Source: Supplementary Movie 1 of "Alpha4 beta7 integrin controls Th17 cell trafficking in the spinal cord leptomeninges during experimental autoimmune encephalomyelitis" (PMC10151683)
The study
The authors use intravital microscopy in mice with experimental autoimmune encephalomyelitis (EAE), a model of multiple sclerosis, to examine how myelin-specific Th1 and Th17 cells behave in the spinal cord leptomeninges and what integrins do in this.

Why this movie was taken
It is a representative example of the epifluorescence recordings used to score cells in vessels and measure blood flow. The recipient is a MOG35-55-immunized C57BL/6 mouse at disease peak (13-15 days after immunization), anaesthetised, with the lumbar cord exposed and the dura intact. Th1 cells made in vitro from 2D2 T cell receptor transgenic mice were labelled with CMFDA and injected intravenously just before imaging; no blocking antibody is mentioned. FITC-dextran shows the vessels. Single greyscale panel: labelled cells are bright spots, pial vessels are paler bands. The authors added a white edge and a white asterisk to point out particular cells. Analysis used 0.04 s frame intervals; no clock or scale bar is visible in the two frames seen, and playback speed is not stated.

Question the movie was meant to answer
How do the injected Th1 cells behave inside the spinal pial vessels at this disease stage?

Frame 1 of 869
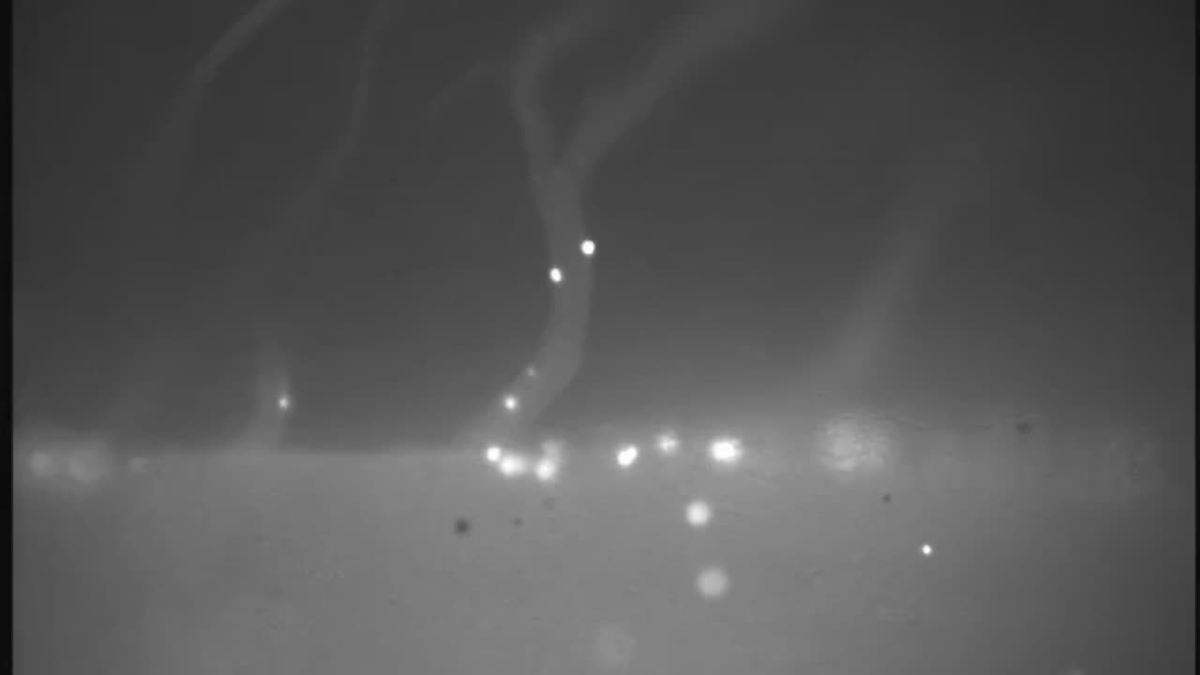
At disease peak, the inflamed pial vessels are already holding myelin-specific Th1 cells. These vessels run in the leptomeninges on the cord surface, where T cells can leave the blood for the subarachnoid space. In other inflamed vessels, a T cell is first slowed by selectins or α4 integrins, then stopped when activated α4β1 and LFA-1 grip endothelial VCAM-1 and ICAM-1, after which it may crawl, detach or cross the wall. The movie tests how far injected 2D2 cells, whose receptor recognises MOG35-55, get along this sequence while blood flow pulls at them.

FITC-dextran outlines a vessel formed where two branches meet, probably a venule draining into the broad vessel across the lower field, likely the dorsal vein. Just beyond the junction, two CMFDA-labelled Th1 cells sit against opposite walls, where endothelial contact is possible. More cells lie where the smaller vessel meets the large one and along the latter's margin. Their compact, unstreaked outlines suggest slow or arrested cells rather than fast-flowing ones, but one frame cannot separate firm adhesion from rolling, nor prove that every cell is intraluminal. The blurred cells lie outside the focal plane. Because the cells were injected just before imaging, most have probably not yet extravasated.

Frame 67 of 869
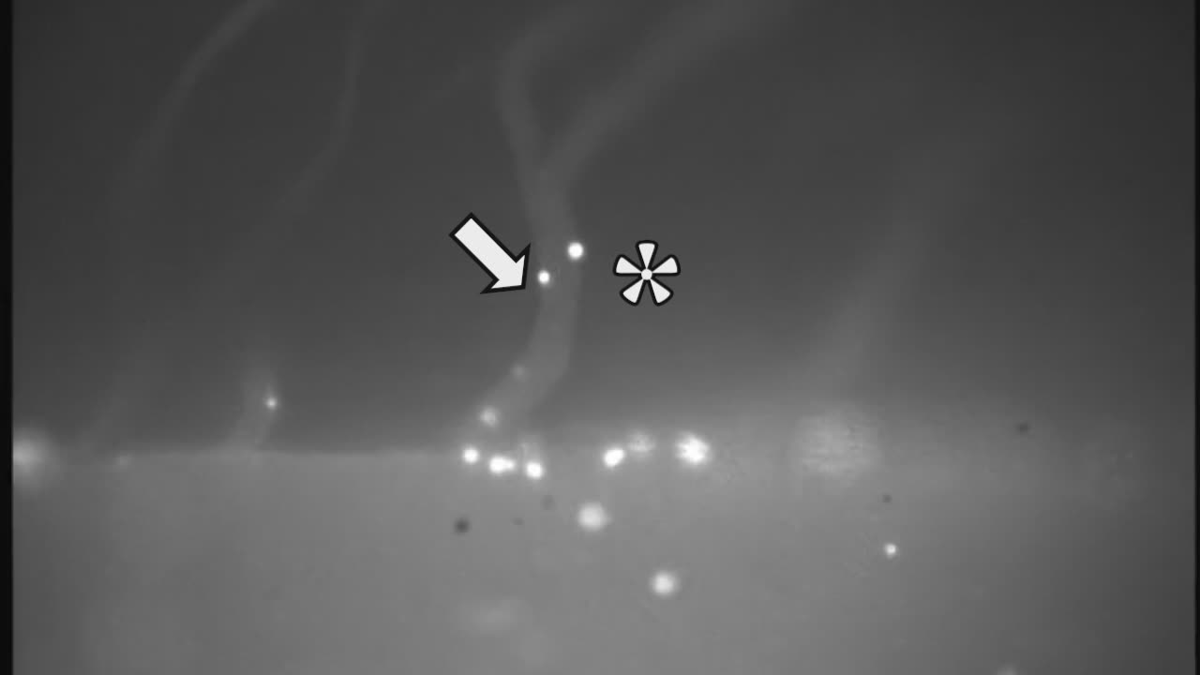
The Th1 cells are now separating into nearly held and rolling populations under the same blood flow. The two cells the authors mark stay on opposite walls below the junction and keep their spacing. Vessel and cells shift together, as expected from breathing, but allowing for that, both marked cells edge about a quarter of a diameter downstream of a faint cell farther along the branch, which does not move. Their grip is therefore strong but not yet complete.

Downstream, another cell advances by roughly its own diameter toward the broad vessel, supporting the guess that this branch drains into it. In the broad vessel, two out-of-focus cells travel in one direction, one more than twice as far as the other, while some cells at the margin hold and others creep. Faint streaks betray much faster cells, probably carried freely. The travelling cells are therefore probably rolling. In other inflamed cord vessels, rolling needs PSGL-1 binding to E- and P-selectin, whereas α4 integrins serve firm adhesion (PMC5387098); this movie cannot show which bonds act, nor can the cells' rotation be seen.

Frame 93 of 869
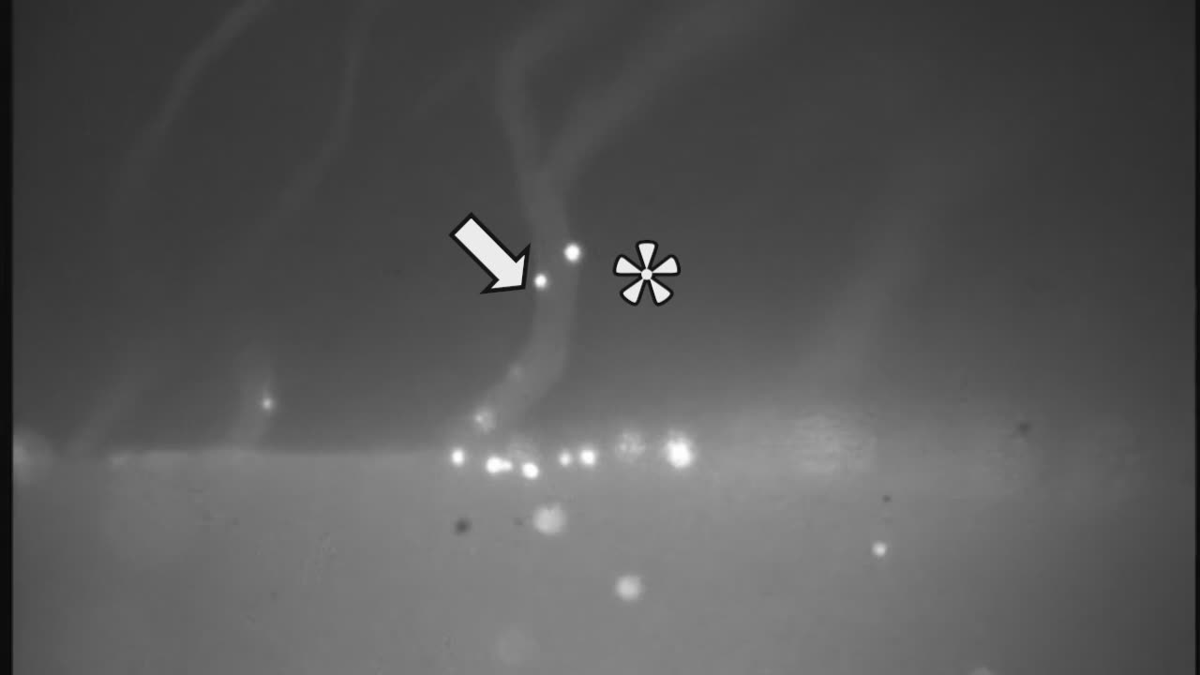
The adhesive bonds of the Th1 cells are proving reversible: two cells touching each other at the broad vessel's margin hold still for roughly a third of a second, then let go, part and travel the way the other rollers go. Within about half a second both have nearly stopped again, one farther along than the other. A short run between two holds suggests that flow breaks one set of bonds and new ones form, probably through selectins or α4 integrins. Cells on either side creep or stay put.

The two out-of-focus cells keep moving, now over more similar distances, and one slows midway; such uneven speed fits rolling better than free flow. In the branch, the cell that had advanced downstream slows but still creeps by about a third of a diameter.

The arrow and asterisk cells again slip together, each by roughly a quarter of a diameter relative to the faint cell downstream, so their spacing barely changes. Both are probably rolling very slowly rather than arrested, since the movement is too fast for typical T cell crawling of 5–15 µm per minute (PMC5387098).

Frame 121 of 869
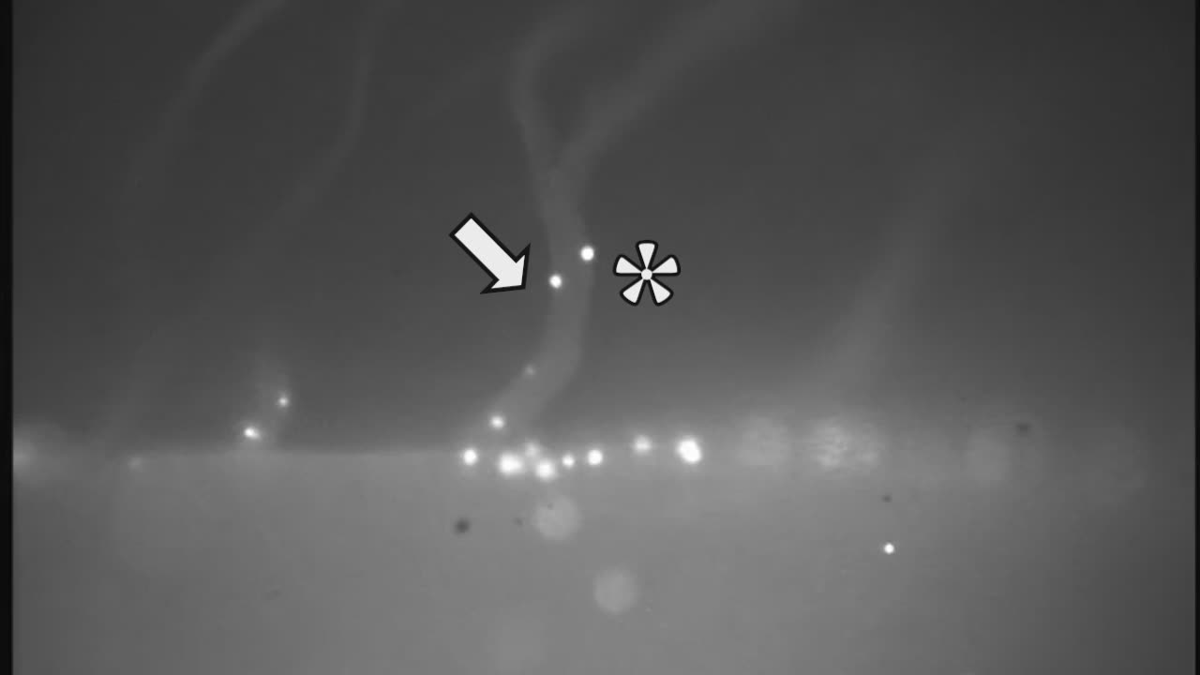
The Th1 cells let go of the vessel wall one by one, so their stop-and-go looks set by each cell's own bonds more than by pulses in blood flow. Over about 1.1 s, of two neighbours at the broad vessel's margin, one creeps about its own diameter while the other holds; as the first stops, the second starts off in the same direction. The two out-of-focus cells also differ: one almost pauses, then travels on, while the other inches forward and slows. Selectins or α4 integrins probably break and re-form these bonds, which this movie cannot distinguish.

In a small side branch, another Th1 cell appears beside a stationary one within about 0.1 s. It is first drawn out along the branch, then compact slightly farther down, as expected if blood delivered it and the endothelium braked it.

The arrow and asterisk cells hold their spacing through the breathing motion, and both now slip only about a tenth of a diameter relative to the faint cell downstream. Their slow rolling has almost paused, though this is too brief to call arrest.

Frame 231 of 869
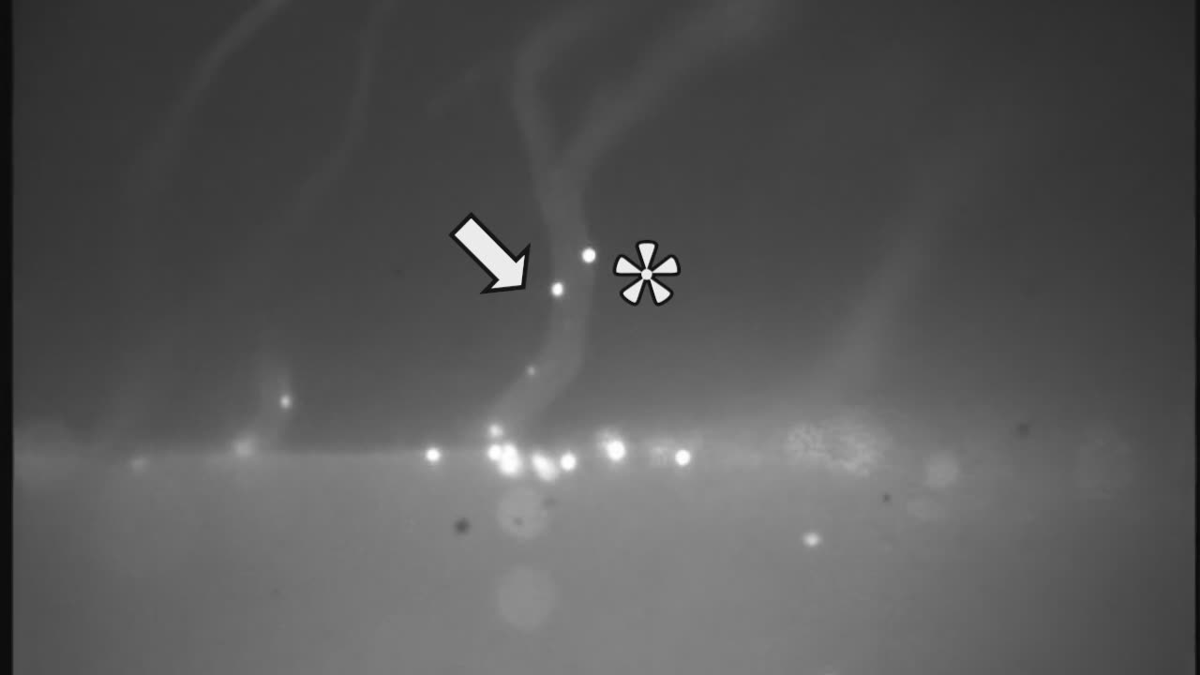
The arrow cell is slipping along the wall while the asterisk cell opposite barely moves. Over about 4.4 s the arrow cell advances by more than half a diameter and the asterisk cell by about a seventh, so the same flow meets two different grips. The arrow cell moves several times faster than typical T cell crawling, so it is probably rolling very slowly, braked by many short-lived bonds. The Th1 cell near the branch mouth inches downstream similarly.

At the broad vessel's margin, one Th1 cell that had been holding suddenly lets go and runs about eight diameters in half a second, past two held cells, before stopping against the cluster downstream. This is the clearest release and recapture so far. Soon afterwards the leading cell hops about two diameters, then almost stops, and of two touching cells one moves away while the other barely creeps. Such unsynchronised release suggests individual bond failure under steady flow. Farther in, a smaller, isolated cell also starts almost still and speeds up, and the two out-of-focus cells keep travelling, one much farther than the other.

In the side branch, the recently caught cell slides toward the broad vessel and blurs at the mouth, so it probably moved deeper along the wall.

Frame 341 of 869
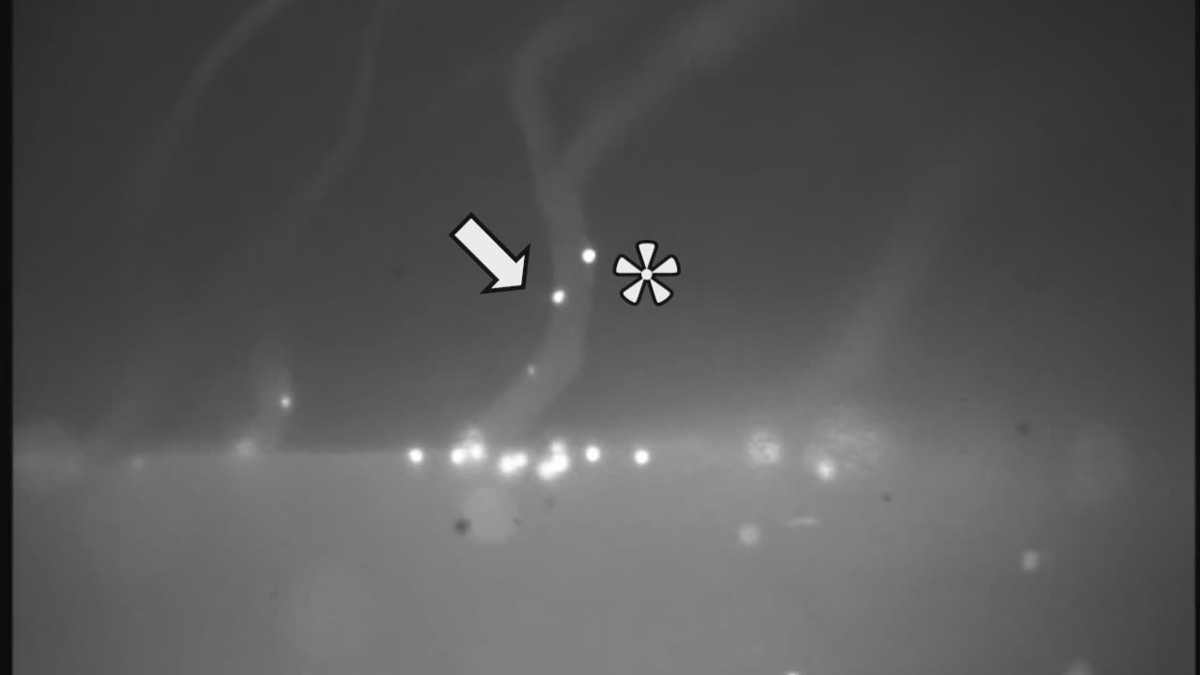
The same inflamed vessel is supporting both firm arrest and slow rolling of Th1 cells. Over about 4.4 s the arrow cell slips another half diameter downstream of the motionless asterisk cell, still too fast for typical crawling. The faint cell farther down the branch and the one in the side branch also hold; crawling would be too slow to show yet. Integrin grip probably differs between individual cells, although local endothelial ligand could contribute.

At the broad vessel's margin, one Th1 cell travels nearly two diameters, then stops about halfway through, while the cell behind it keeps closing the gap. A smaller cell separates from its group and catches up with a slower one. The cell at the branch mouth passes into the broad vessel and takes its flow direction, strengthening the case for drainage into it.

One out-of-focus cell travels over five times as far as the other, in uneven bursts. Blood still brings further cells from upstream, and brief streaks mark unbraked ones.

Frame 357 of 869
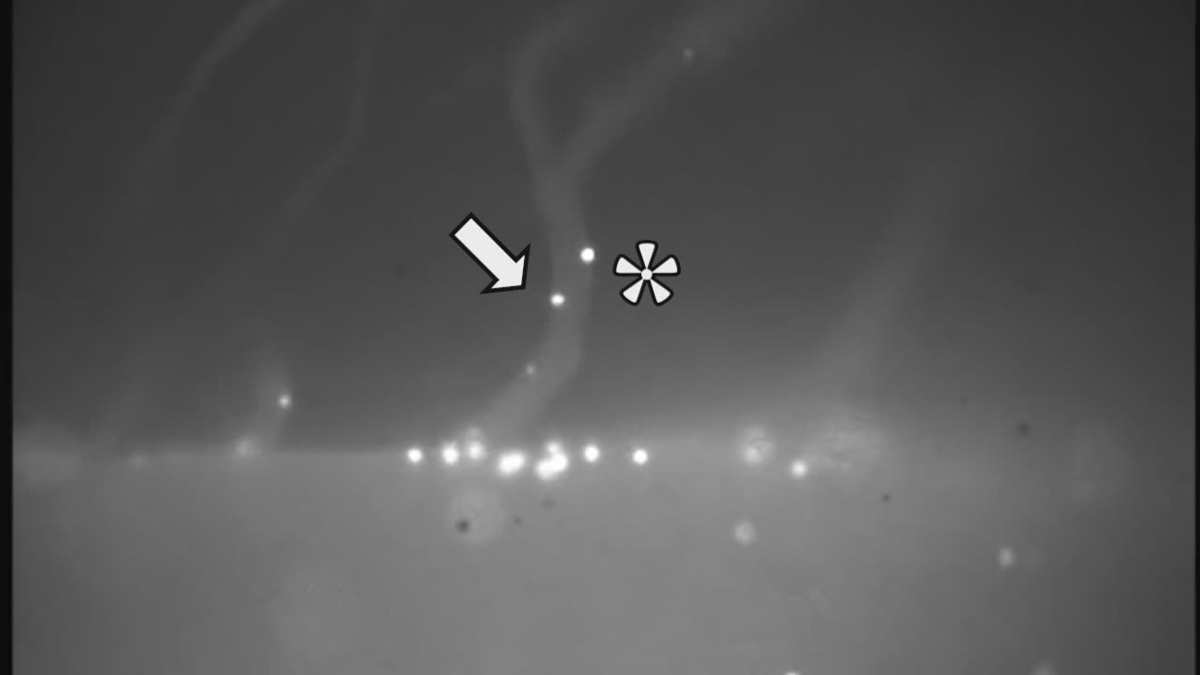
The same endothelium keeps letting Th1 cells slip in small steps. Over 0.64 s, the arrow cell slips another quarter diameter from the asterisk cell, mostly early, then nearly holds, so its slow rolling is also stepwise. At the broad vessel's margin, one Th1 cell pulls half a diameter away from its touching neighbour, and another farther upstream travels nearly two diameters before slowing. Most other margin cells hold, so release remains individual. Farther into this vessel, one blurred cell rolls on while another barely moves.

In a feeding branch upstream of the junction, a sharp spot brightens over about a quarter of a second at the edge of a blurred Th1 cell that was already there, then keeps its place. Blood delivering a new cell should show an approach or an abrupt appearance, whereas this spot grows in place. It is therefore more likely a second cell at another depth coming into view, or light from the blurred cell focused by overlying tissue, than a fresh capture.

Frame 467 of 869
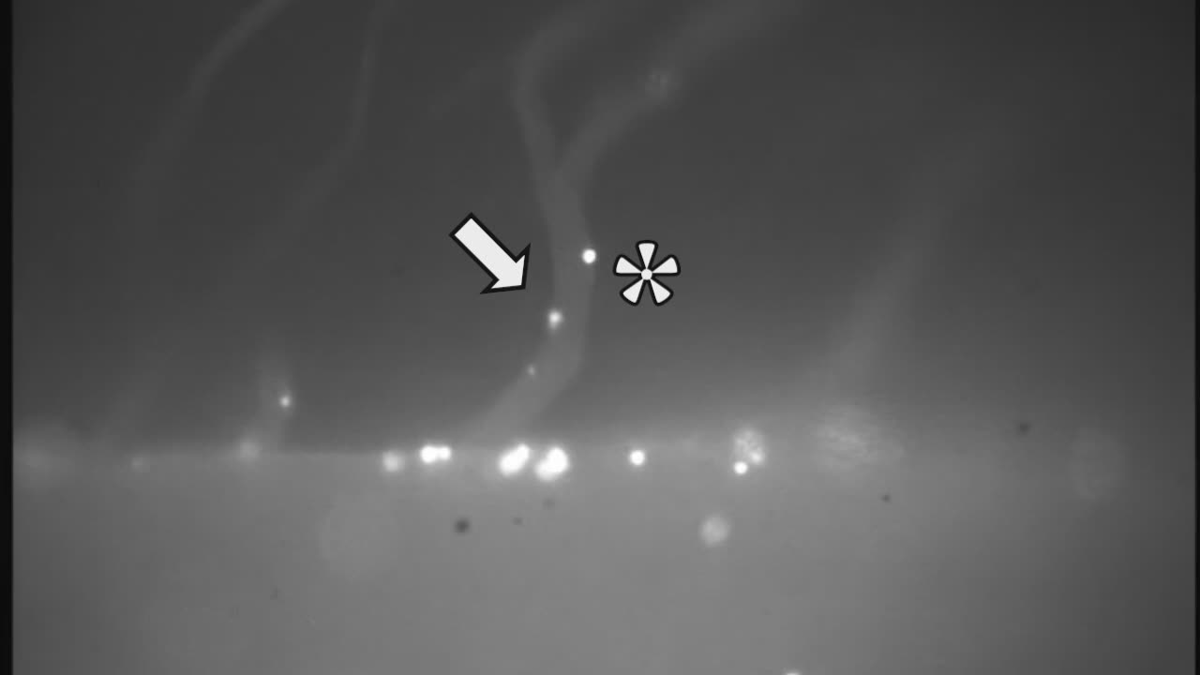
The arrow cell slips in a burst while the asterisk cell stays held. Over about 4.4 s it moves more than a cell diameter farther downstream, mostly in the second half, and its compact outline becomes uneven, then drawn out along the flow. Shear may be stretching it against its remaining bonds, or an irregular cell may be turning as it rolls; defocus could contribute.

In the same branch, an unbraked Th1 cell sweeps from the other feeding branch through the junction, past both marked cells and on toward the broad vessel in about 0.3 s. It shows directly that the branch drains this way and that flow is brisk: it covers in 0.1 s more than the arrow cell does in seconds, so adhesion holds the others back.

At the broad vessel's margin, one cell waits, then runs into a cluster within about 1 s and stops there; another creeps from one group to the next, and a third catches the cell ahead. Locally dense ligand or obstruction by held cells could explain this gathering. Farther in, a roller makes two sudden hops of several diameters, each within about 0.2 s, then brakes beside a slower cell.

In the feeding branch, the sharp spot drifts slightly against the flow and fades, while the blurred cell beside it rolls several diameters downstream. The spot was thus probably not a cell caught and then released.

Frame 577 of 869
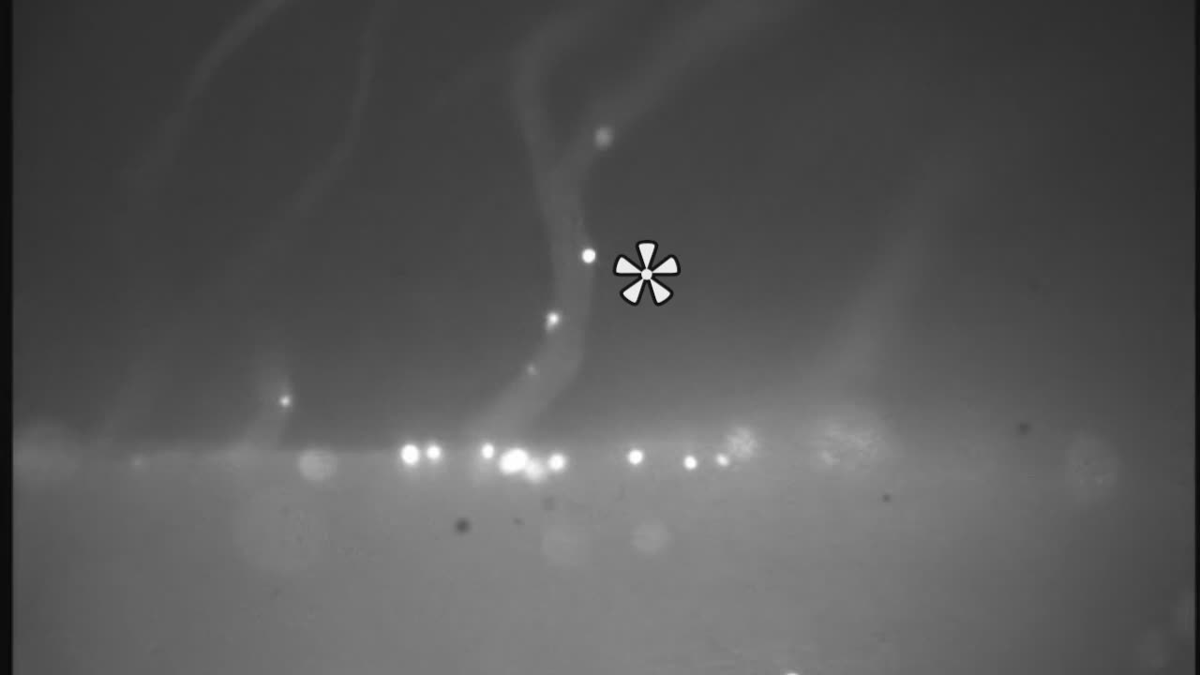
The endothelium has regained its hold on the arrow cell: over about 4.4 s its distance from the still-held asterisk cell barely changes. Its outline stays uneven, with a small tail now pointing downstream, possibly a trailing attachment turned by flow or simply a change of shape. The longer slip before this now looks like one step of stop-and-go rolling.

In the feeding branch, the blurred Th1 cell that was already approaching rolls five or six diameters toward the junction, then nearly stops, probably as new bonds form.

At the broad vessel's margin, the clusters loosen. Two small cells roll away from a nearly stationary blurred one, while another creeps from its group to touch the held cell ahead. The leading, blurred cell rolls on by about five diameters. A solitary neighbour does not move, so arrest needs no crowding. Farther in, two overlapping rollers part: one pulls ahead while the other lingers, then follows. A brief streak shows that unbraked cells still pass.

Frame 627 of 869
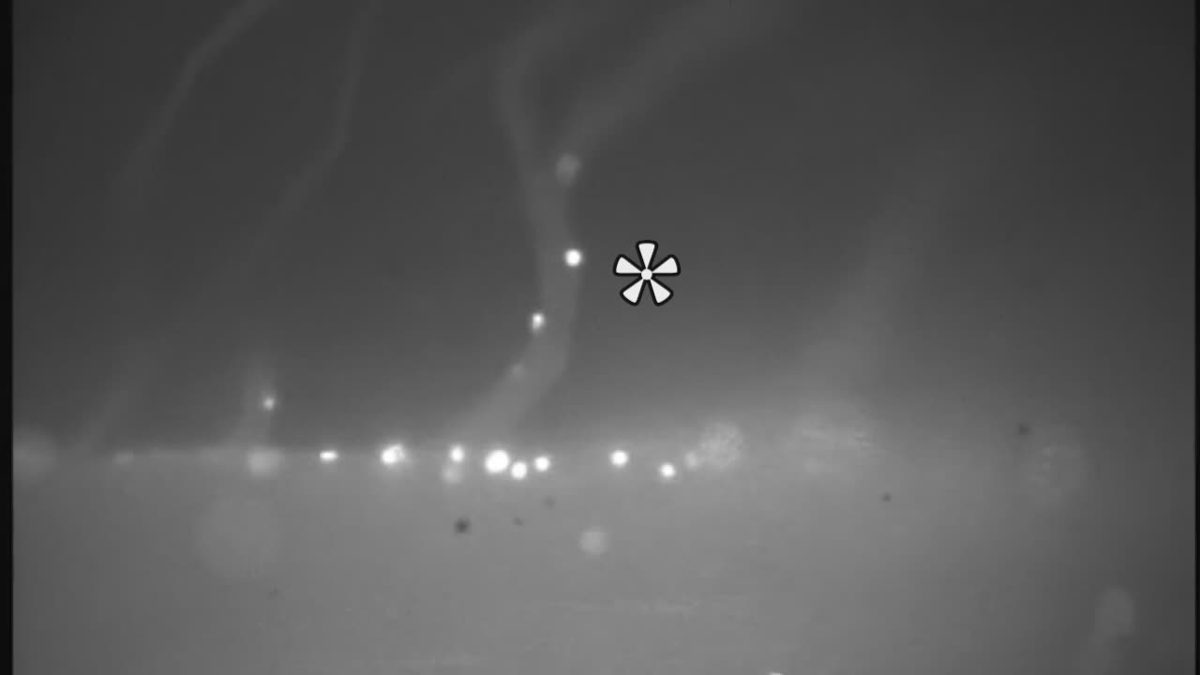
The endothelium is braking a Th1 cell rather than stopping it as it reaches the junction. In the feeding branch, the cell that had nearly stopped rolls on, covering about two diameters in 2 s, as expected if bonds break and re-form quickly. Downstream of it, the asterisk and arrow cells keep their spacing, so the arrow cell's renewed hold persists under continuing flow.

At the broad vessel's margin, one small cell creeps about a diameter, mainly in the first second, while its neighbours upstream hold. Another closes on the cell ahead until they overlap. Then, right at the end, a Th1 cell emerges at the downstream edge of this pair, jumps about three diameters in less than 0.1 s and brakes almost at once. Both members of the pair remain, so it either slipped from behind them or came from the blood; in either case the wall recaptures it very quickly.

A blurred cell just inside this margin, faintly present throughout, sharpens as breathing shifts the tissue, and so does one in the margin cluster. Neither slides, so their blur reflected depth, not detachment or arrival.

